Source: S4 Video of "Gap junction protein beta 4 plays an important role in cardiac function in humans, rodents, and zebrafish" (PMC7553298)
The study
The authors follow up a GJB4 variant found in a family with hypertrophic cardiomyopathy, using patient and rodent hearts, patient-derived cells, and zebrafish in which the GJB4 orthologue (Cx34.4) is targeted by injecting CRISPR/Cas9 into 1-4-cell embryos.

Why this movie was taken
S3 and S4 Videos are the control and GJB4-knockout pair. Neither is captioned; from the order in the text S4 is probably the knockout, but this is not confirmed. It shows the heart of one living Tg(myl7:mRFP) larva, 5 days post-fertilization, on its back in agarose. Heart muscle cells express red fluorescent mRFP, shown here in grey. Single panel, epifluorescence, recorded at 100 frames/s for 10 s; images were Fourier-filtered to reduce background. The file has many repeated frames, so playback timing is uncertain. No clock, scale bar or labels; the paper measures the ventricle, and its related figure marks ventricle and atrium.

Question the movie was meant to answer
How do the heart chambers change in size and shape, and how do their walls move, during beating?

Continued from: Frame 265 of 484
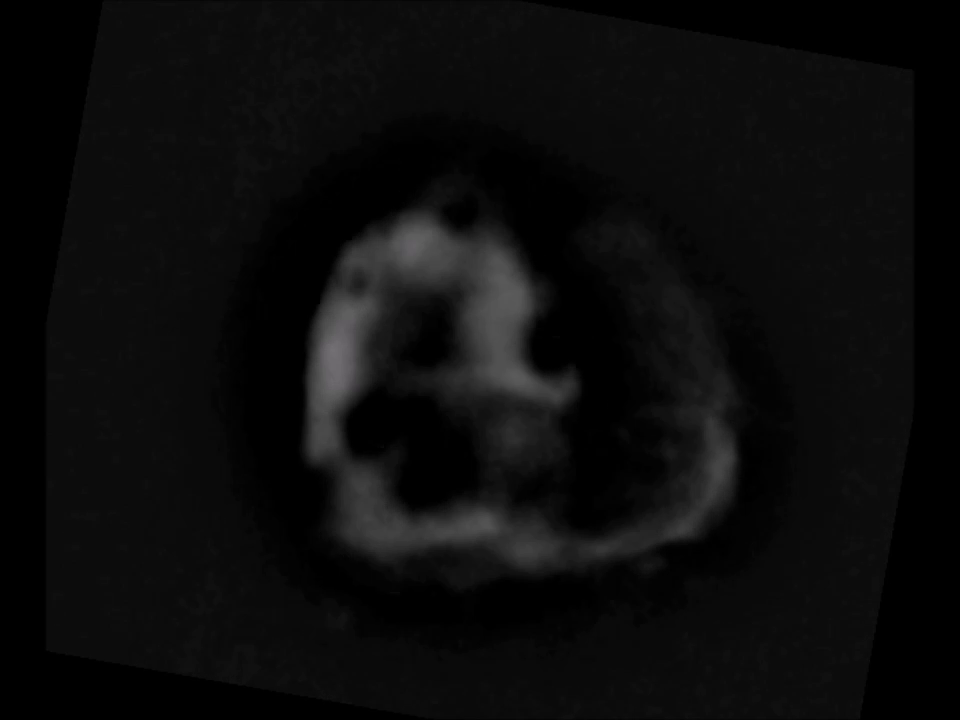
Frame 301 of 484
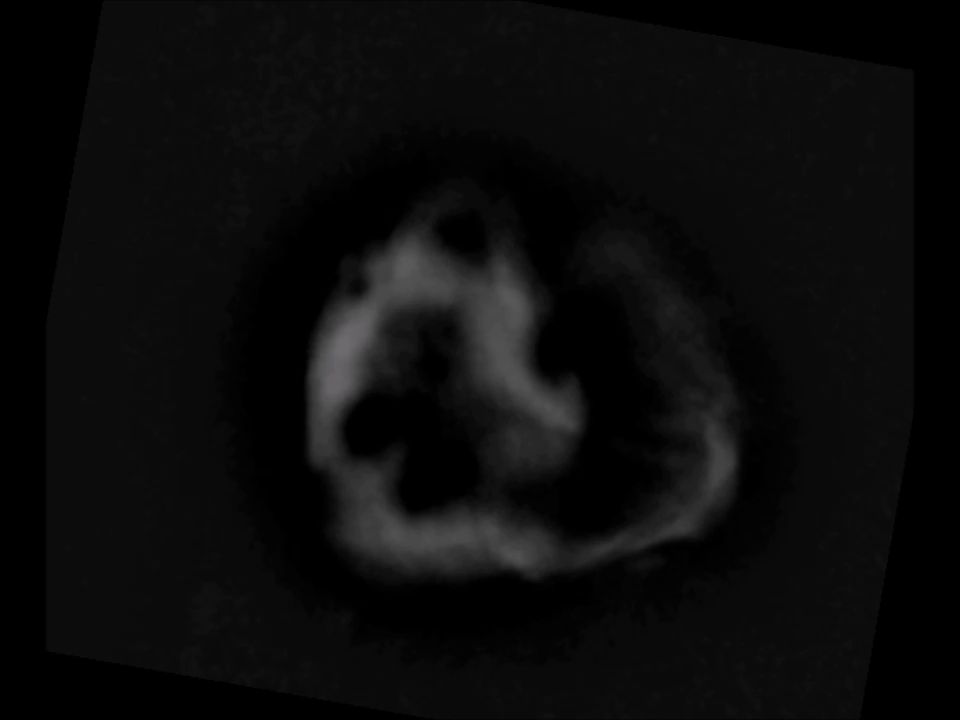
The ventricle carries its contraction through to peak narrowing, and only at the end shows a first sign of relaxing, while the atrium stays large. The roof draws down step by step from the outflow base, the outer wall thickens inward behind its fixed outer edge, and the shoulder facing the atrium pulls in further. In general, shortening myocytes around the chamber raise pressure and eject blood in this way. The lower wall loses its kink near the canal and its outer edge moves back out at the end while it is still thick, so this region may be the first to lengthen; twisting could produce the same mixture.

The ridge across the ventricular lumen fades, so the upper and lower cavities merge, and the thick atrial-side band slants into the canal lip.

The outflow cone opens around a larger dark space as the roof descends. This fits blood entering and stretching the outflow base late in ejection; the descending roof could also stretch or tilt it.

The atrial roof becomes more distinct and starts to move inward slightly, which may mark the beginning of atrial shortening, but the cavity has not clearly emptied.

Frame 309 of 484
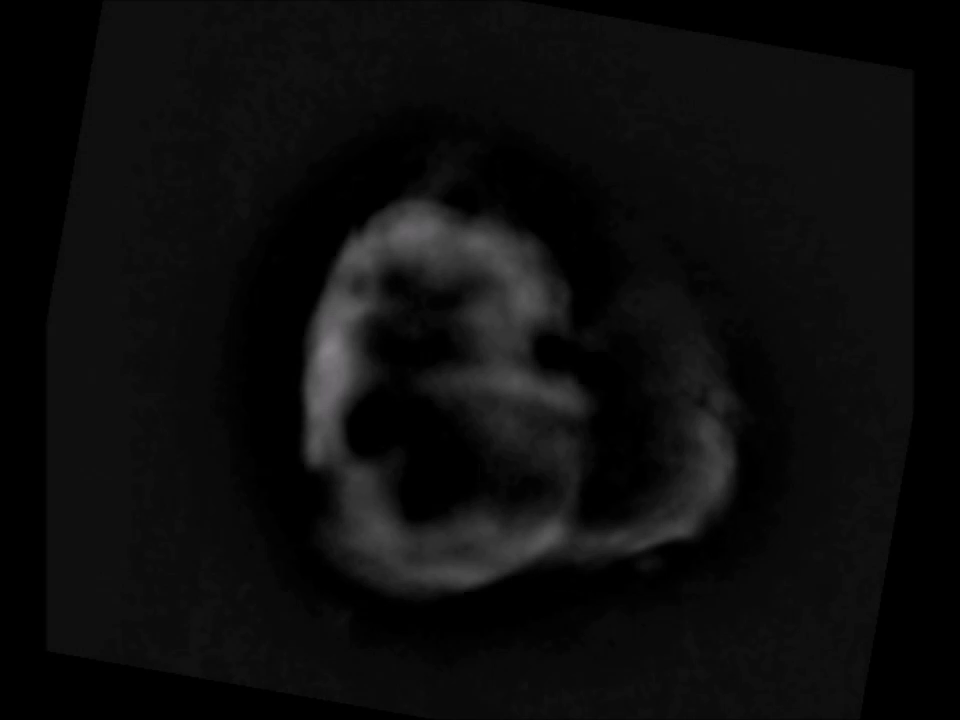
The ventricle has filled, the atrium has emptied, and a new contraction is probably just starting beside the canal. Relaxation and filling are skipped in one step. Ventricular myocardium has rounded out on several sides: the shoulder facing the atrium bulges, the lower wall sags into a smooth outward bow, the roof rises where the outflow cone had been, and the outer wall is thin again on its inner face. The atrial roof, bowed outward before, has drawn in toward the canal, as expected after atrial myocytes shorten.

The wall beside the canal, however, is already thick toward the upper lumen and folded into a hollow, although the rest of the chamber is wide. The same local thickening appeared before in a full ventricle entering contraction, so it more likely marks early shortening near the canal than incomplete relaxation; folding or twist remains possible. The ridge crosses the lumen from this fold, in an expanded ventricle, so it is a poor marker of strong contraction.

The canal lip shifts toward the outflow end, and the faint border joining the lips returns, as in the earlier filled state; it probably marks the canal's muscular rim, not a closed valve. The outer edge of the outer wall remains still.

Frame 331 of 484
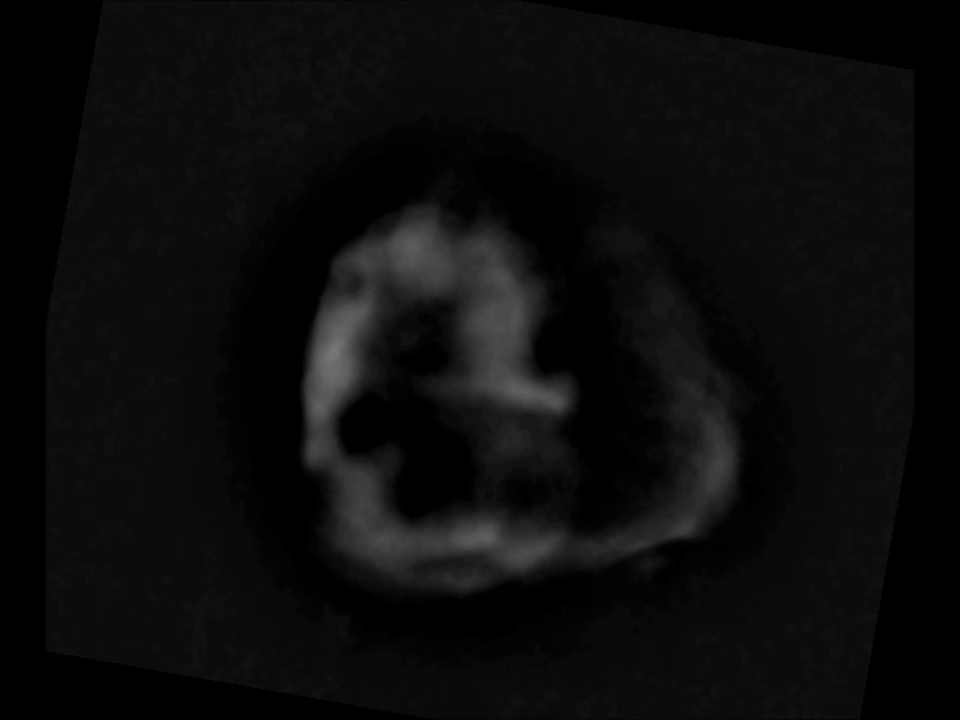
The ventricle contracts and probably ejects blood while the atrium refills. Ventricular myocytes begin shortening gently: the upper lumen narrows first as its roof and atrial-side wall thicken inward, while the outer contour hardly changes. The shoulder facing the atrium then pulls in strongly, opening the pinched hollow beside the canal lip, and the lower wall lifts and flattens. This supports last note's suggestion that contraction was just starting, although repeated frames prevent timing its spread.

The lower wall now shows a bright inner band separated from its outer edge by a dark slit, perhaps trabecular or folded myocardium bunched by shortening, or wall at another depth. At the outflow end the roof draws down around a notch, without the tall cone seen in late contraction. That is expected if the cone is outflow tissue stretched by ejected blood, because this contraction is still early.

The atrial roof bows outward and the cavity widens toward the retracting ventricle, as expected during venous filling. Alternation of the chambers persists. The outer wall thickens only slightly so far, later than the wall beside the canal, and its outer edge stays fixed.

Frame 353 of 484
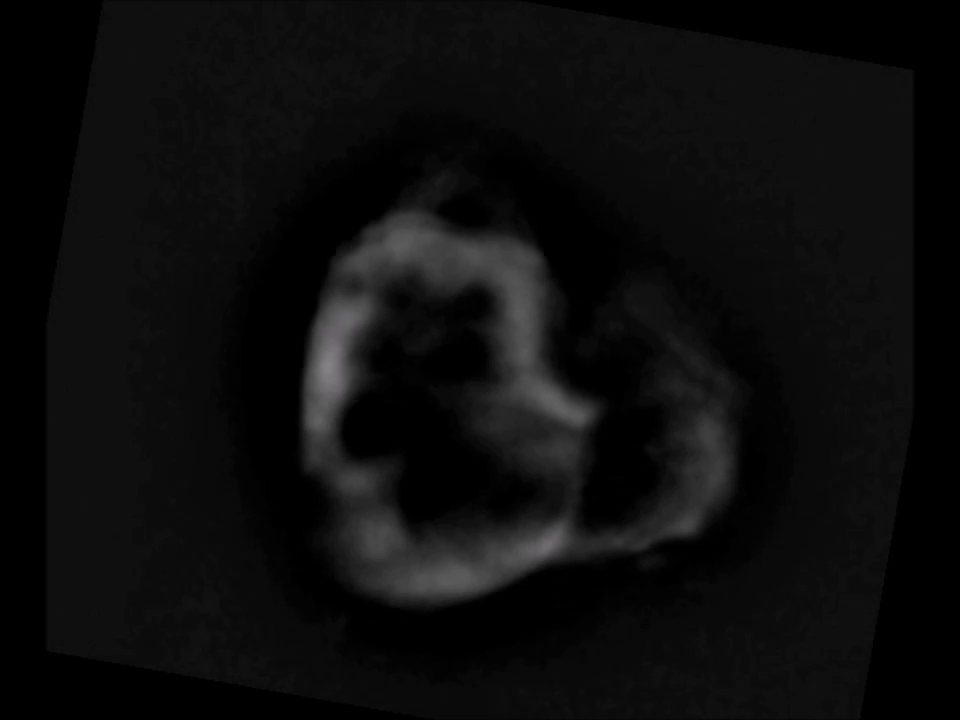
The ventricle contracts further and is then seen relaxed and full, with the atrium small; peak contraction, relaxation and most of the filling are skipped in one step. Ventricular shortening first goes further: the roof draws down, the outer wall thickens inward and the lower wall lifts and kinks near the canal. By the end the atrial-side wall has thinned, the upper lumen has widened and the lower wall sags into a smooth bow. The atrial roof has drawn in sharply and the cavity is much smaller, so atrial contraction probably contributed to this filling.

The canal lip swings toward the atrium and the faint border joining the lips returns, again in the filled state, supporting a muscular rim rather than a closed valve.

The outer edge of the lower wall faded as the inner band rose, so the slit I read as bunched trabeculae may instead have separated the wall from an imprint of its earlier position. The outflow cone appears as the contraction advances, and a dark space under it is still there in the filling ventricle, as slowly recoiling elastic tissue or tilt could explain. The outer wall thickens and then thins from its inner face while its outer edge barely moves.

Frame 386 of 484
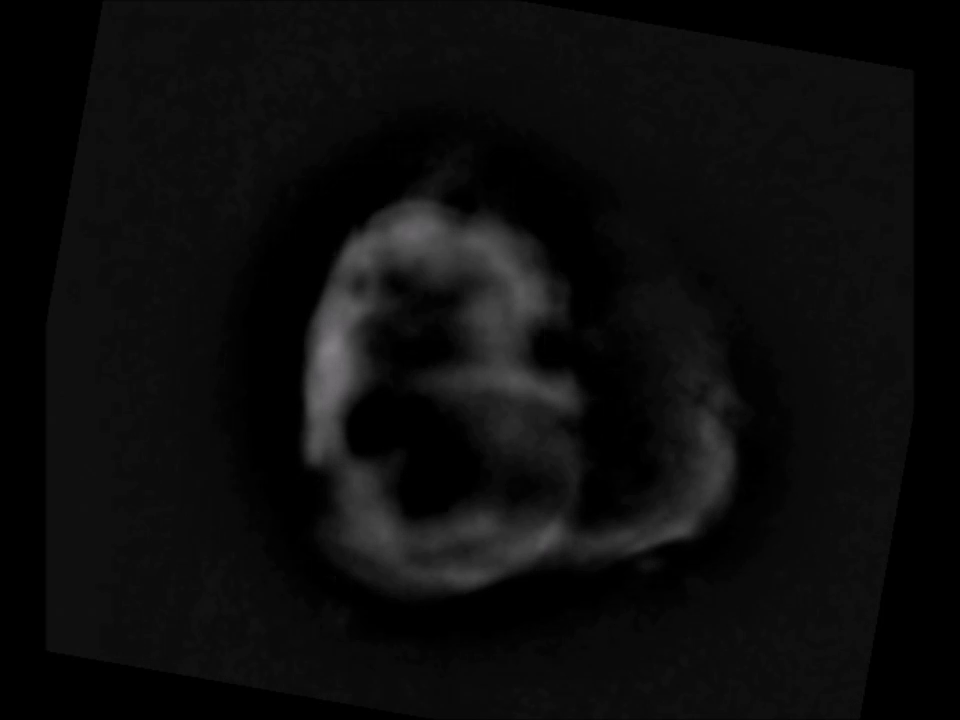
The ventricle probably passes from filling into early contraction, starting near the canal, while the atrium switches from emptying to refilling. Little moves at first. Then the ventricular wall beside the canal lip thickens into the upper lumen and folds into a deep hollow, while the shoulder above it bulges toward the atrium and the roof rises into the space held by the outflow cone. Regions not yet shortening may be pushed outward by rising pressure, although twisting could look similar. This strengthens the earlier suggestion that the same bulging shape marked the onset of contraction.

The ridge across the lumen grows out from the lip base as the hollow deepens, so it is more likely infolded wall than an isolated trabecula. Later the lower wall splits again into inner and outer bands and starts to lift, which revives bunched myocardium as an explanation, though a filtering imprint remains possible.

The atrial roof fades outward and the cavity widens. The ventricle's outer wall barely moves.

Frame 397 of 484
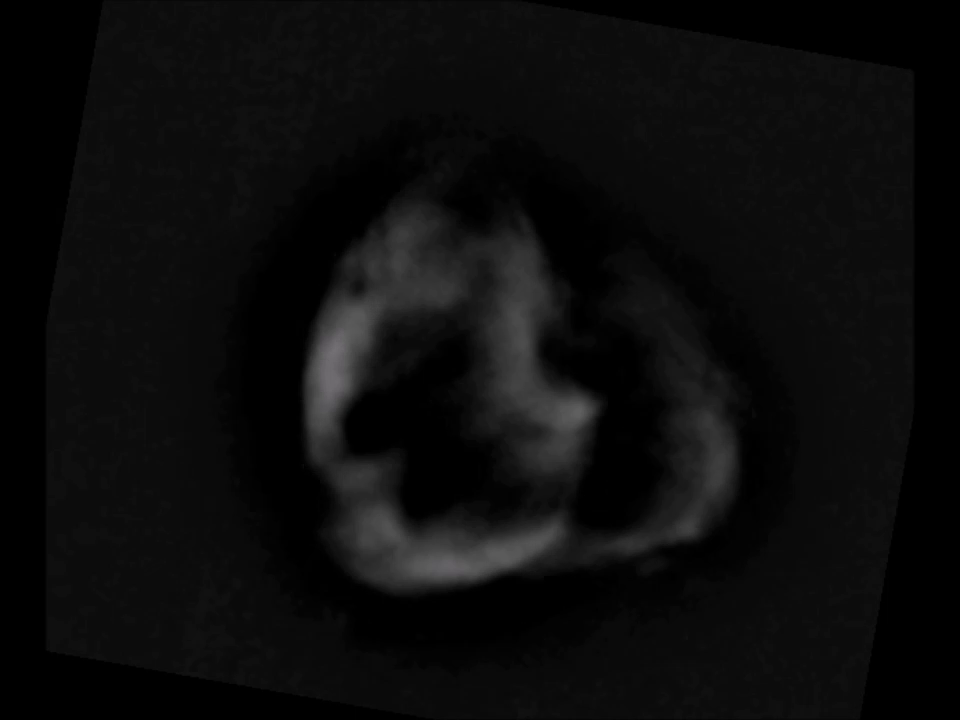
The ventricle has probably contracted unseen and is caught relaxing, while the atrium has begun to empty. Nothing moves at first; then the heart changes in one step from early contraction to a chamber whose atrial-side wall is thinner and whose outer wall is thicker than before. That combination does not fit contraction simply going further, because the wall beside the canal had been thickening; it fits relaxation after a skipped peak. The atrial-side myocardium now forms a straight band running into a pointed canal lip, and haze lies under the roof, probably roof myocardium seen obliquely. The roof has dropped below a tall outflow cone, which again fits outflow myocardium stretched by ejection, or tilt.

The ridge across the lumen disappears as the hollow beside the lip opens, supporting infolded wall over a fixed trabecula. The lower wall merges into one thick band that bows smoothly, which suggests lengthening has begun there; its slit was therefore transient, but this does not separate bunching from imprint.

The atrial roof has drawn inward and become more distinct and straighter, and the far wall broader, as atrial shortening would produce. The outer edge of the outer ventricular wall still barely moves.

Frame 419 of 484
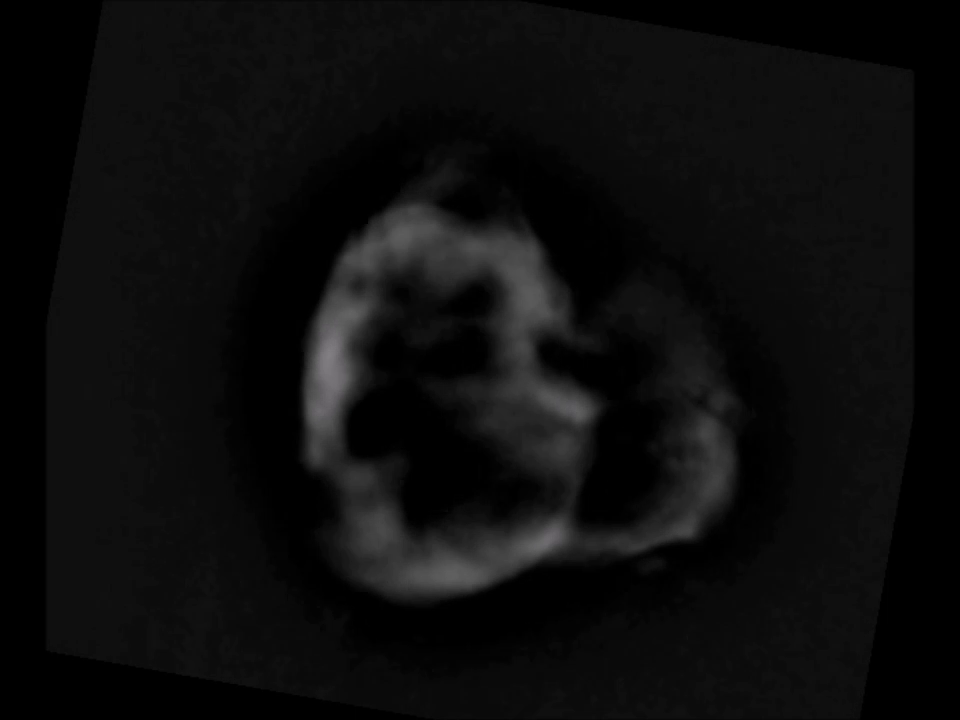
The ventricle relaxes and fills while the atrium empties into it, which supports the last note's reading that lengthening and atrial contraction had begun. The thick atrial-side ventricular wall slims, its shoulder bulges toward the atrium, the roof rounds up beneath the outflow cone and the lower wall sags slightly further, as expected when myocytes lengthen and blood stretches them. The outer wall takes part by thinning from its inner face, although its outer edge hardly moves. The atrial roof draws inward and loses its sharp edge, while diffuse myocardial signal spreads over the shrinking cavity, as shortening walls crowd together.

The faint border joining the canal lips sharpens, again accompanying ventricular filling. The hollow beside the lip is pinched as the shoulder expands, and the ridge returns across the lumen with faint strands above it. Wall bulging around a fixed canal could produce this fold, though trabeculae coming into focus remain possible, so I tied the ridge too closely to early contraction.

The outflow cone shrinks but persists, consistent with slow recoil or tilt.

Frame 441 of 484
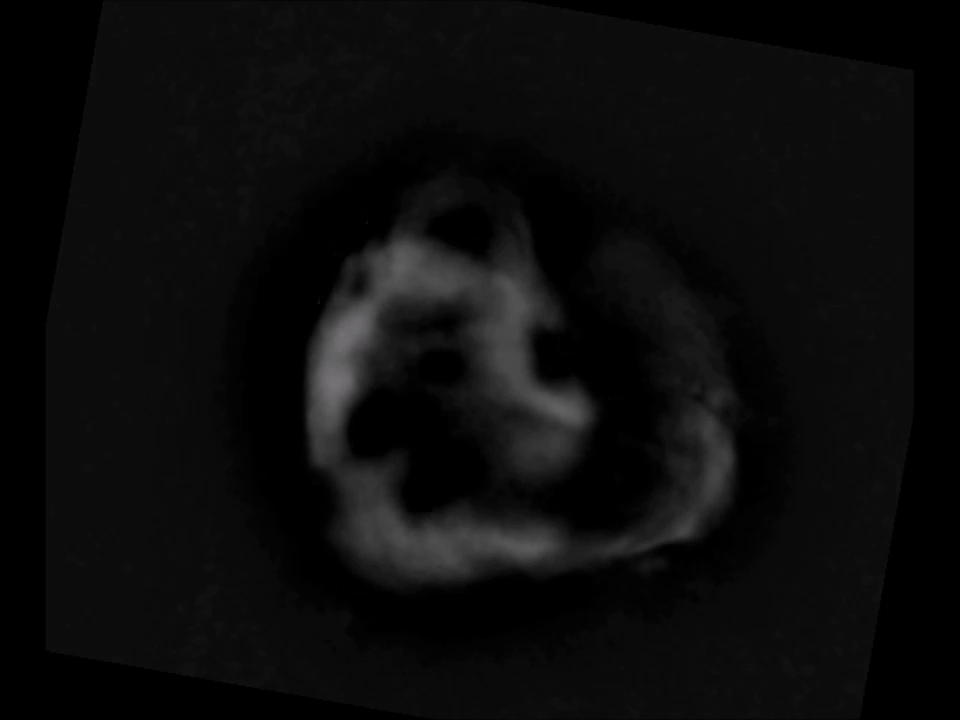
The ventricle holds its filled state and is next seen late in contraction or just past its peak, with the atrium large again. During the hold, the upper lumen flattens slightly and the ridge below it sharpens. The main shortening is then skipped in one step: the roof has dropped, the shoulder facing the atrium has pulled in as the wall there thickened, the outer wall has thickened from its inner face, and the lower wall has lifted from a bow into a nearly flat band. The outflow cone rises again around a dark space, consistent with tissue stretched by ejection, though tilt remains possible. Because the onset is unseen, this step cannot show how activation spreads.

The atrial roof fades outward and the cavity widens toward the retracted ventricle, as venous filling would produce. The border joining the canal lips disappears, leaving a hazy patch beneath the upper lip, probably canal myocardium seen obliquely; unlabelled leaflets still leave valve state unknown.

The ridge sharpened while the ventricle was full and faded as it contracted, further weakening its link to strong shortening. The outer edge of the outer wall again moves least.

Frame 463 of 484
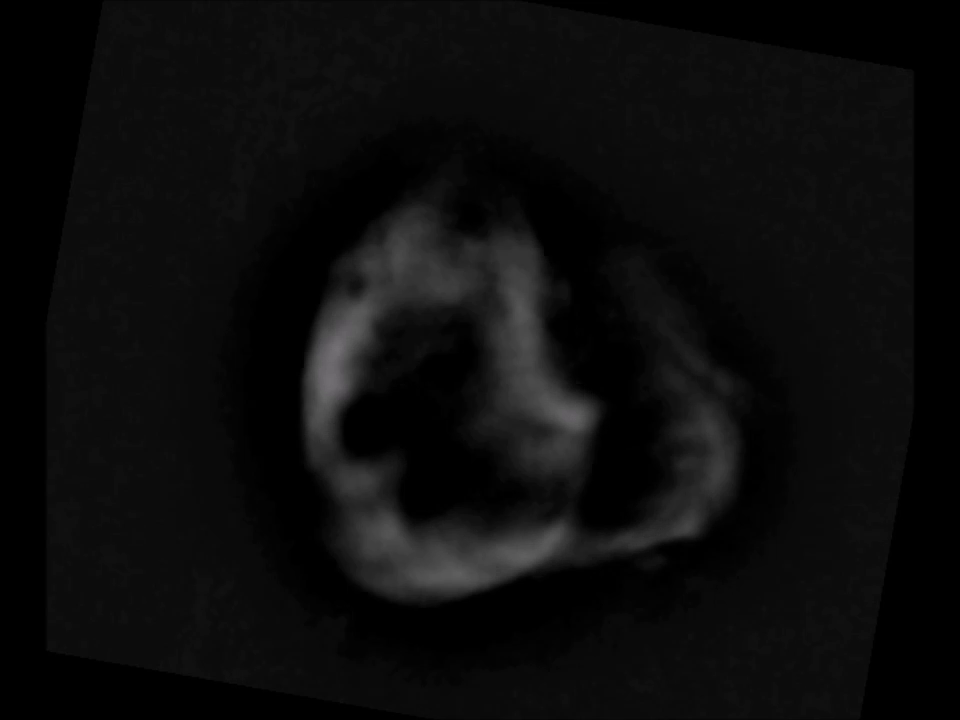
The ventricle relaxes and begins to refill while the atrium contracts, reversing the chamber states of the last note. The lower ventricular wall sags and the upper lumen widens together from the first change, while the outflow cone is still open. The atrial-side wall then straightens as the hollow beside the canal lip opens out, the outer wall thins from its inner face, and the roof rises into the shrinking cone, as expected when myocytes lengthen and ejected blood leaves the outflow base, though tilt remains possible. No single region clearly leads this relaxation.

The atrial roof draws in and sharpens and its far wall broadens, so atrial shortening probably adds to ventricular filling almost from its beginning. The border joining the canal lips returns, continuous with the hazy patch beneath the upper lip, which supports obliquely seen canal myocardium; valve state remains unknown. The outer edge of the outer ventricular wall again moves least.

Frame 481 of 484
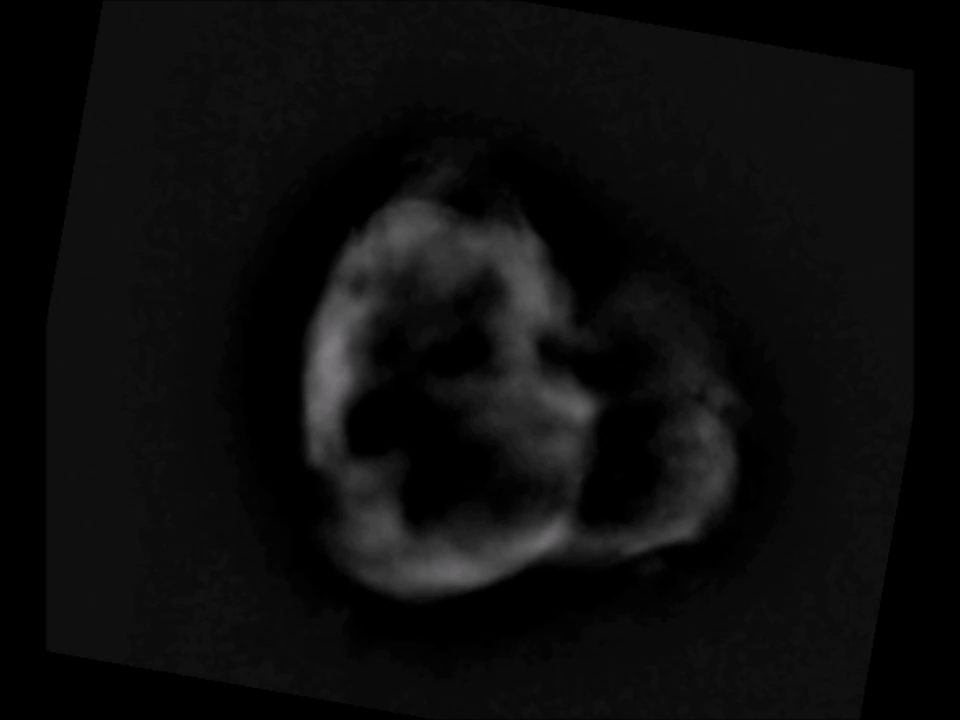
The ventricle completes filling while the atrium empties into it, carrying on the relaxation and atrial contraction that had just begun. After a brief hold, ventricular myocardium rounds out in one step: the roof rises into a dome where the outflow cone stood, leaving only faint strands, and the shoulder facing the atrium bulges, as expected when lengthened myocytes are stretched by incoming blood. The outer wall thins from its inner face at the same time. The atrial roof draws inward and its signal becomes diffuse over a smaller cavity, as shortening walls would crowd together.

The bulging shoulder pinches the hollow beside the canal lip, and the ridge returns across the lumen. This repeats the earlier filled state, favouring wall folded around a relatively fixed canal, although a trabecula coming into focus remains possible. The border joining the lips persists.

Across the movie the chambers keep alternating. The outer wall's outer edge stays nearly fixed, but the wall thickens and thins with each contraction. The heart in the paired S3 movie also keeps a nearly fixed outer edge with a thickening wall, so this lopsided outline is not special to this larva and gives no support for an effect of Cx34.4 loss.

